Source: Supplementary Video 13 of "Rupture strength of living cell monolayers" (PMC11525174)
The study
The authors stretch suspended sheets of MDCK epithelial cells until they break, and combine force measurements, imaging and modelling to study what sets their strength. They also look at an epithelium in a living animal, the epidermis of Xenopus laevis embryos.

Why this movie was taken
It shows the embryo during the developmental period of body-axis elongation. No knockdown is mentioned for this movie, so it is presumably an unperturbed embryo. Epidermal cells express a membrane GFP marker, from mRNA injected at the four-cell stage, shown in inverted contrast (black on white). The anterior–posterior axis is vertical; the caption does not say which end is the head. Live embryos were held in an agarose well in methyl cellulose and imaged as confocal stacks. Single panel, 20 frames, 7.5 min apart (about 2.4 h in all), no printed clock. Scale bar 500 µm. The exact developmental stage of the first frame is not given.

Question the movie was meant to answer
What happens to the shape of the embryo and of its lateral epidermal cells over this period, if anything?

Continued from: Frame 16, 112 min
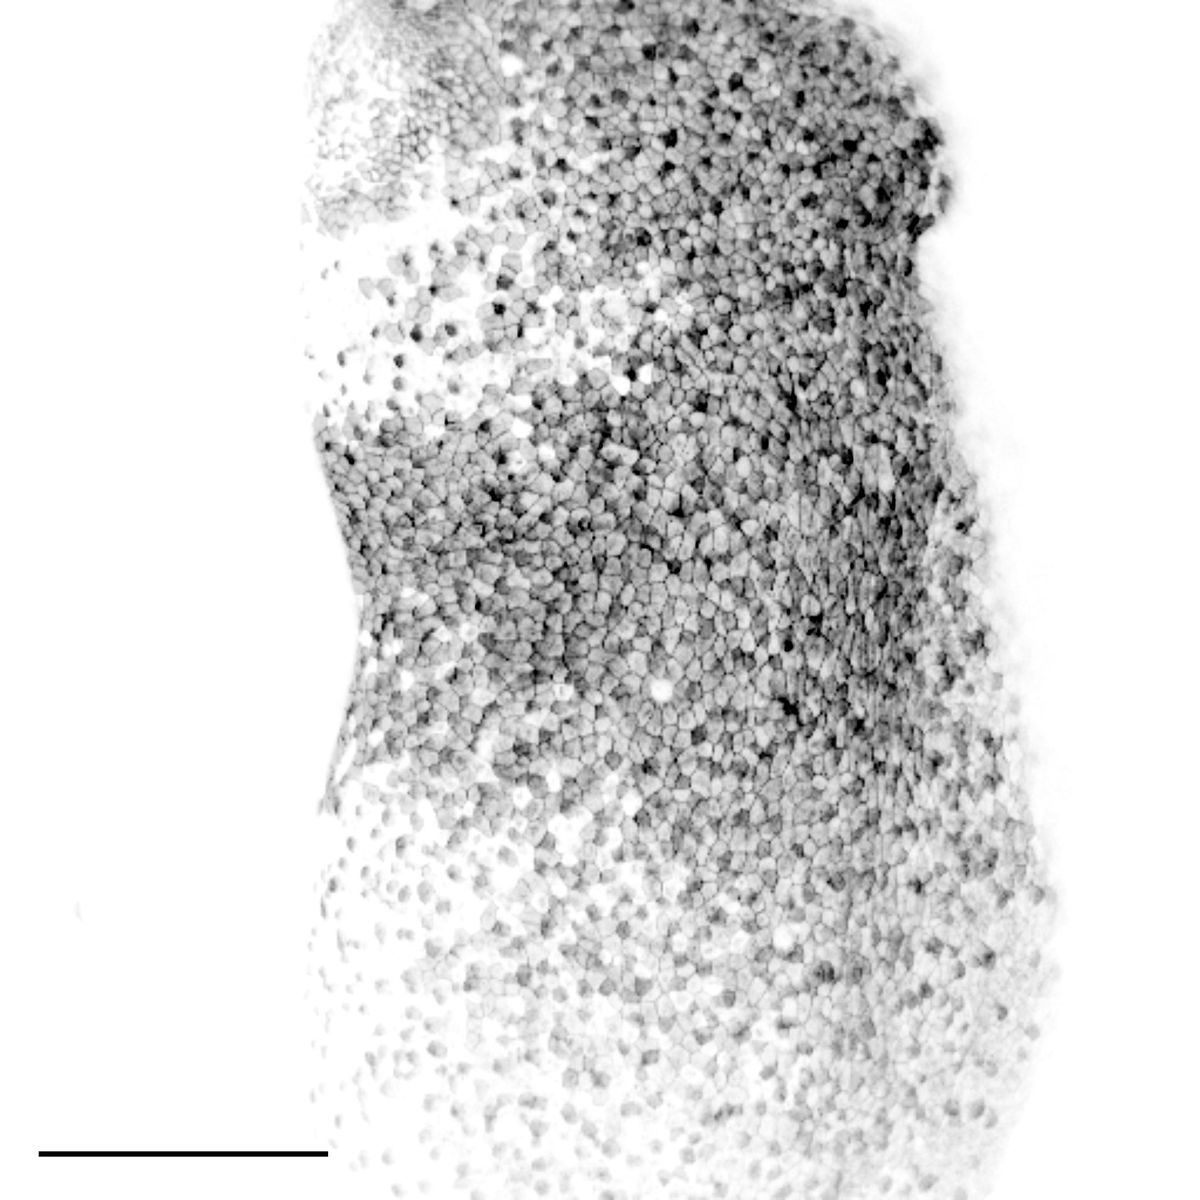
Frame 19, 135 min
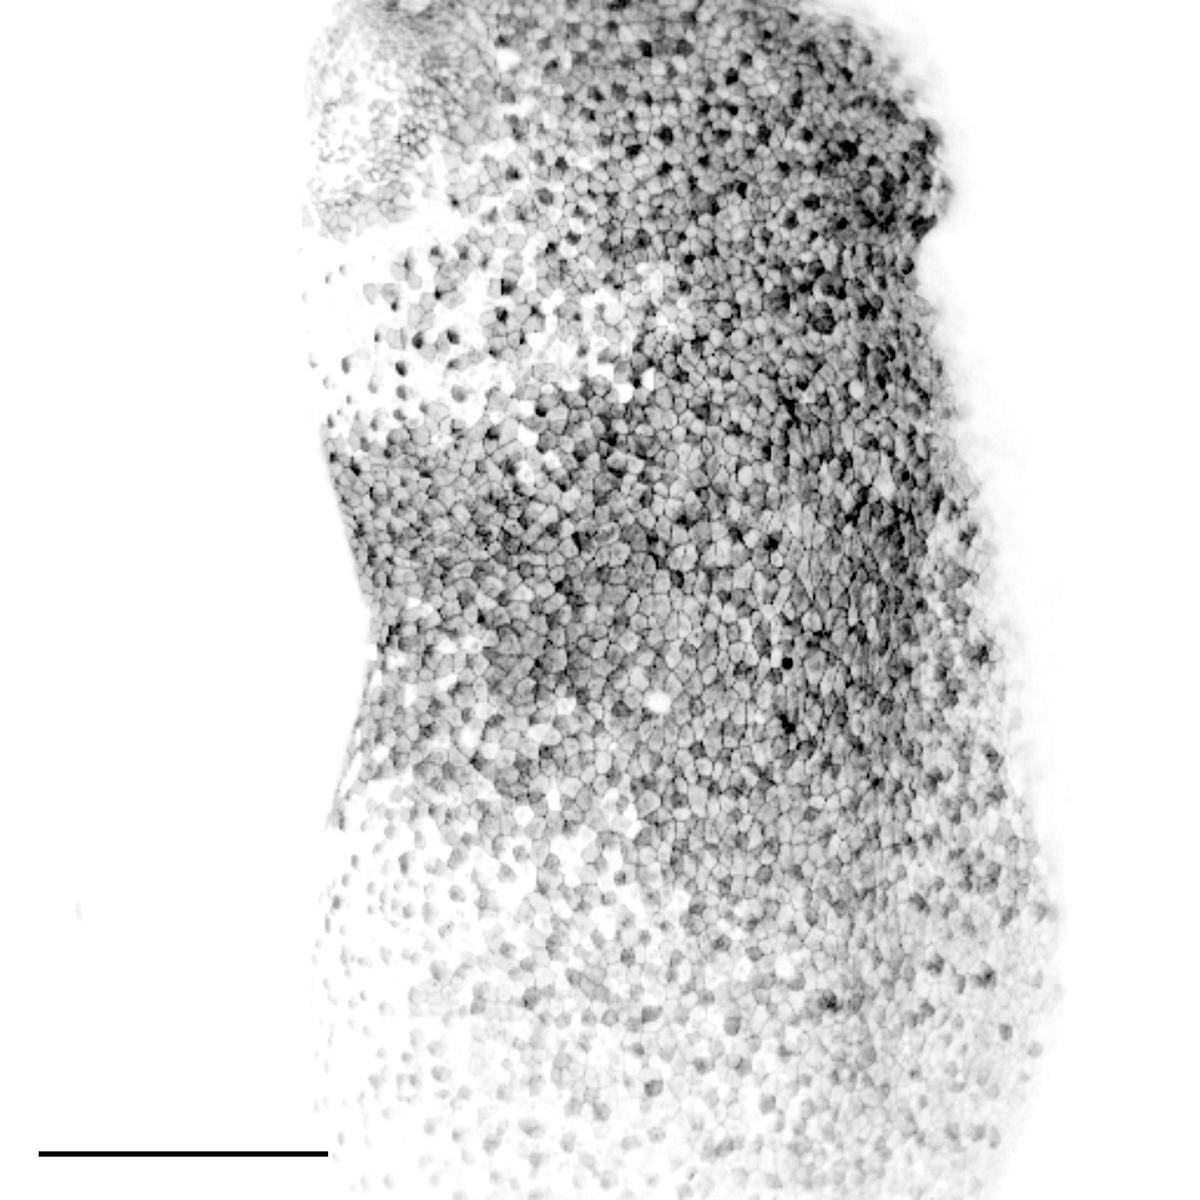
The trunk is still lengthening, and the epidermis extends with it. Cells in the middle of the swollen end move up to about 10 µm outward, the pale mid-flank cell advances about 22 µm the other way, and a strongly labelled cell farther along about 45–50 µm. This opposed motion cannot be simple drift. It gives about 3.5% axial stretch along the mid-flank in 22 min and 2–2.5% at the edges, so elongation is slowing gently.

Narrowing has slowed more. The waist outline moves inward by only about 10 µm, cells beside it by about 5 µm, and the pale cell and belly side scarcely shift, so the flank narrows by about 1% or less. Little rolling or further bending is evident.

Mid-flank cells stay polygonal in recognisable groups despite the accumulating stretch, and the belly-side band stays axially aligned without further elongation. The sheet must therefore share strain by other means as well. Added cells are one: in the pale band, where few neighbours hide them, strongly labelled faces that started as spots at cell corners are now polygons several times larger, probably multiciliated or other deep-derived cells expanding at the surface. Junction remodelling probably contributes but is not resolved. No tear appears.

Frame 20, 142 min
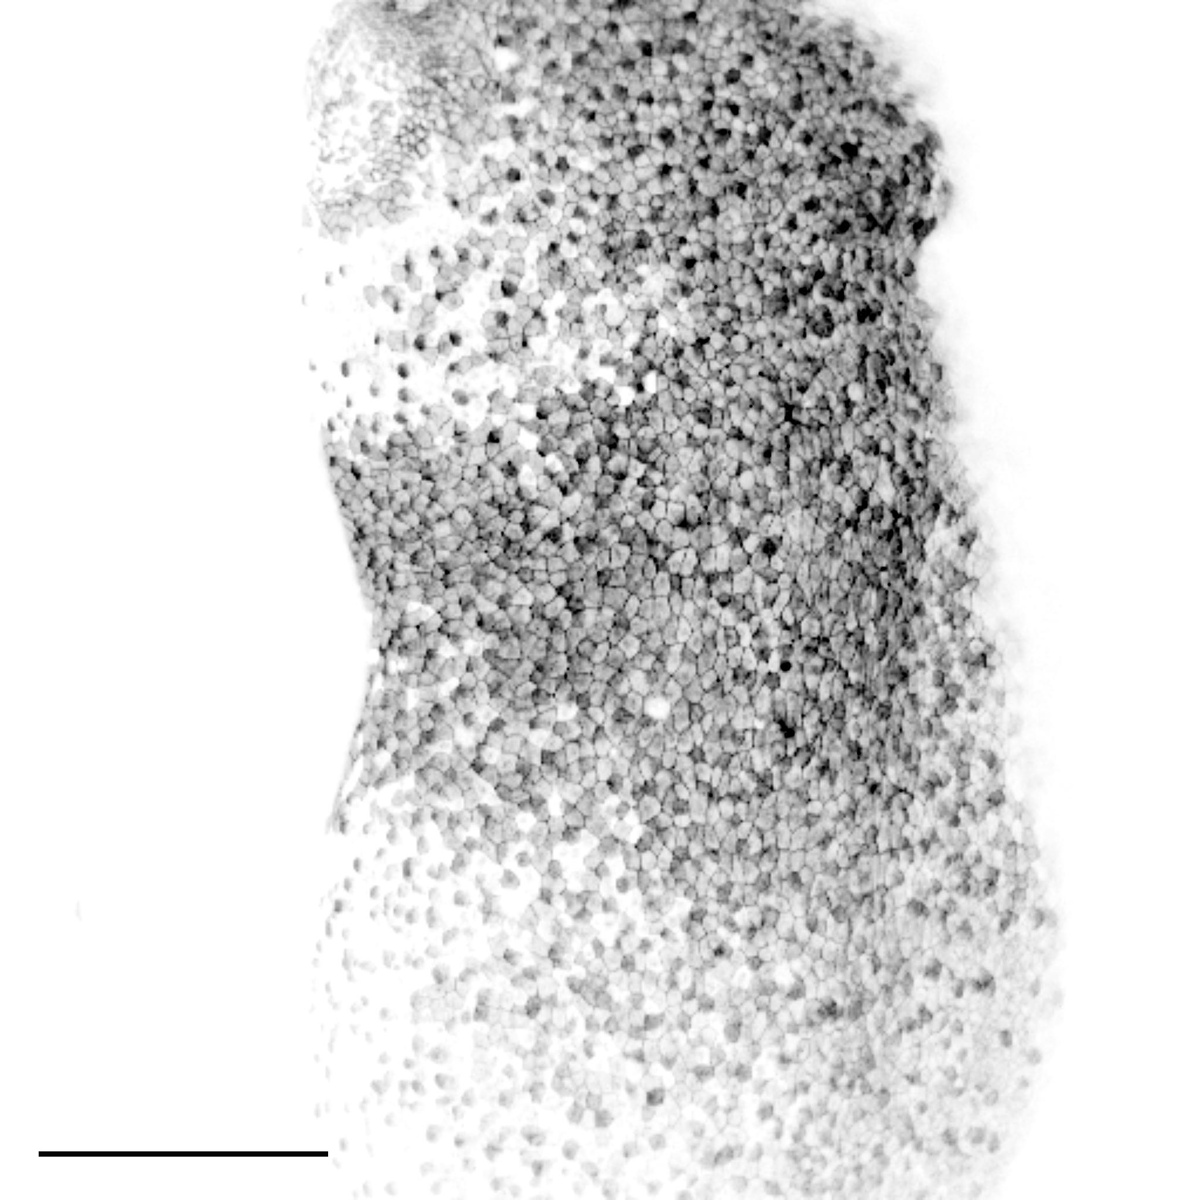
The trunk is still lengthening as the movie ends, with the epidermis carried along as a continuous sheet. Most cells near the swollen end stay essentially fixed over these 7.5 min, while the pale mid-flank cell advances roughly 10 µm and cells farther along 10–15 µm. That gradient is about 0.5% stretch, small enough to be approximate and no faster than just before. The waist hardly changes, so narrowing is not resolvable here.

Over 2.4 h the flank has lengthened by about a third along its middle and by about 15–20% near its edges, so my early point that small strains would hide in cell shape no longer suffices. Mid-flank cells have lengthened along the axis by much less than their tissue, and belly-side cells show little net change. Modest cell stretching therefore combines with other responses. A division was seen early on, and strongly labelled faces in the swollen end and pale band have grown into full polygons, which is probably insertion of deep cells. Neighbour exchange may add to these but is not followed here. No tear appears, so this slow strain, probably imposed by deeper tissues, stays within what the sheet tolerates.

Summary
The embryonic epidermis is a continuous, junction-linked sheet that must cover a body reshaped probably from within, by convergent extension of axial tissues. From 0 to 142 min, flank cells moved away from the swollen end in proportion to their distance from it, while cells in the middle and belly side of that end moved the opposite way, mostly in the first 68 min, so the trunk stretched rather than drifted. Axial stretch totalled about a third along the mid-flank, 16% beside the concave edge and 20% at the belly edge. It ran at 5–6% per 22 min in mid-flank at first and about 3.5% late. The waist outline drew in by about 100 µm, mostly by 112 min, and the mid-trunk narrowed by about 14%, with the belly-side outline also moving inward; the widest part of the belly narrowed less. Bending and a slight roll, mainly before 68 min, accompanied the narrowing.

Flank cells travelled in recognisable groups with no visible tear. Cell lengthening took up only part of the tissue strain. Division and growing surface faces, probably of deep cells inserting, add cells to the sheet; junction remodelling was not followed. Adhesion and cytoskeletal remodelling could plausibly keep tension tolerable at this slow rate, although the movie measures no force.

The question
The movie answers this partly. The embryo's change is clear: comparing 0, 45, 90 and 142 min, the trunk lengthens by about 15–30% depending on the line followed and becomes slimmer, with a deeper waist. The pale mid-flank cell advances about 160 µm in all.

The cellular answer is weaker. Between 0 and 142 min mid-flank cells become modestly more elongated along the axis, well short of the elongation they would show if each simply stretched with the tissue. Outline counts there rise about as fast as the patch's area, suggesting added cells. Slender belly-side cells were already present at 0 min and did not become more slender, so edge curvature probably contributes. In the study's closer view of control embryos (Supplementary Video 14), cells are clearly slender along the axis and become more so, so the response may vary by region. Segmentation on the curved surface is needed. The movie alone does not show what drives elongation.

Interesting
Strongly labelled faces open at cell corners and widen steadily from 0 to 142 min in the swollen end and pale band, from about 100–200 to 400 µm². This resembles apical emergence of deep-layer progenitors. In Xenopus, multiciliated cells insert between stages 18 and 24 and ionocytes are in place by stage 27 (PMC12274442). Confidence in the growth is high, as their surroundings do not fade; confidence in identity is moderate. Live ciliated-cell and ionocyte reporters would test it, and blocking insertion would test whether added cells relieve strain.

Axial strain is uneven. At the level of the waist, mid-flank and inner belly-side cells advance about 150–185 µm, but cells by the waist outline only about 125 µm and those at the belly edge about 135 µm. Differential extension could bend the trunk. Confidence is moderate, limited by projection. Three-dimensional strain maps, with and without blocking axial convergent extension, would test it.

A patch of much smaller cells persists at the swollen end, beside larger epidermis. A strongly labelled bulge on the belly side of that end could be the cement gland, which would make this end the head. The patch's persistence is clear, but both identities are guesses. Placode, eye and cement-gland markers, plus local laser ablation, would test them.

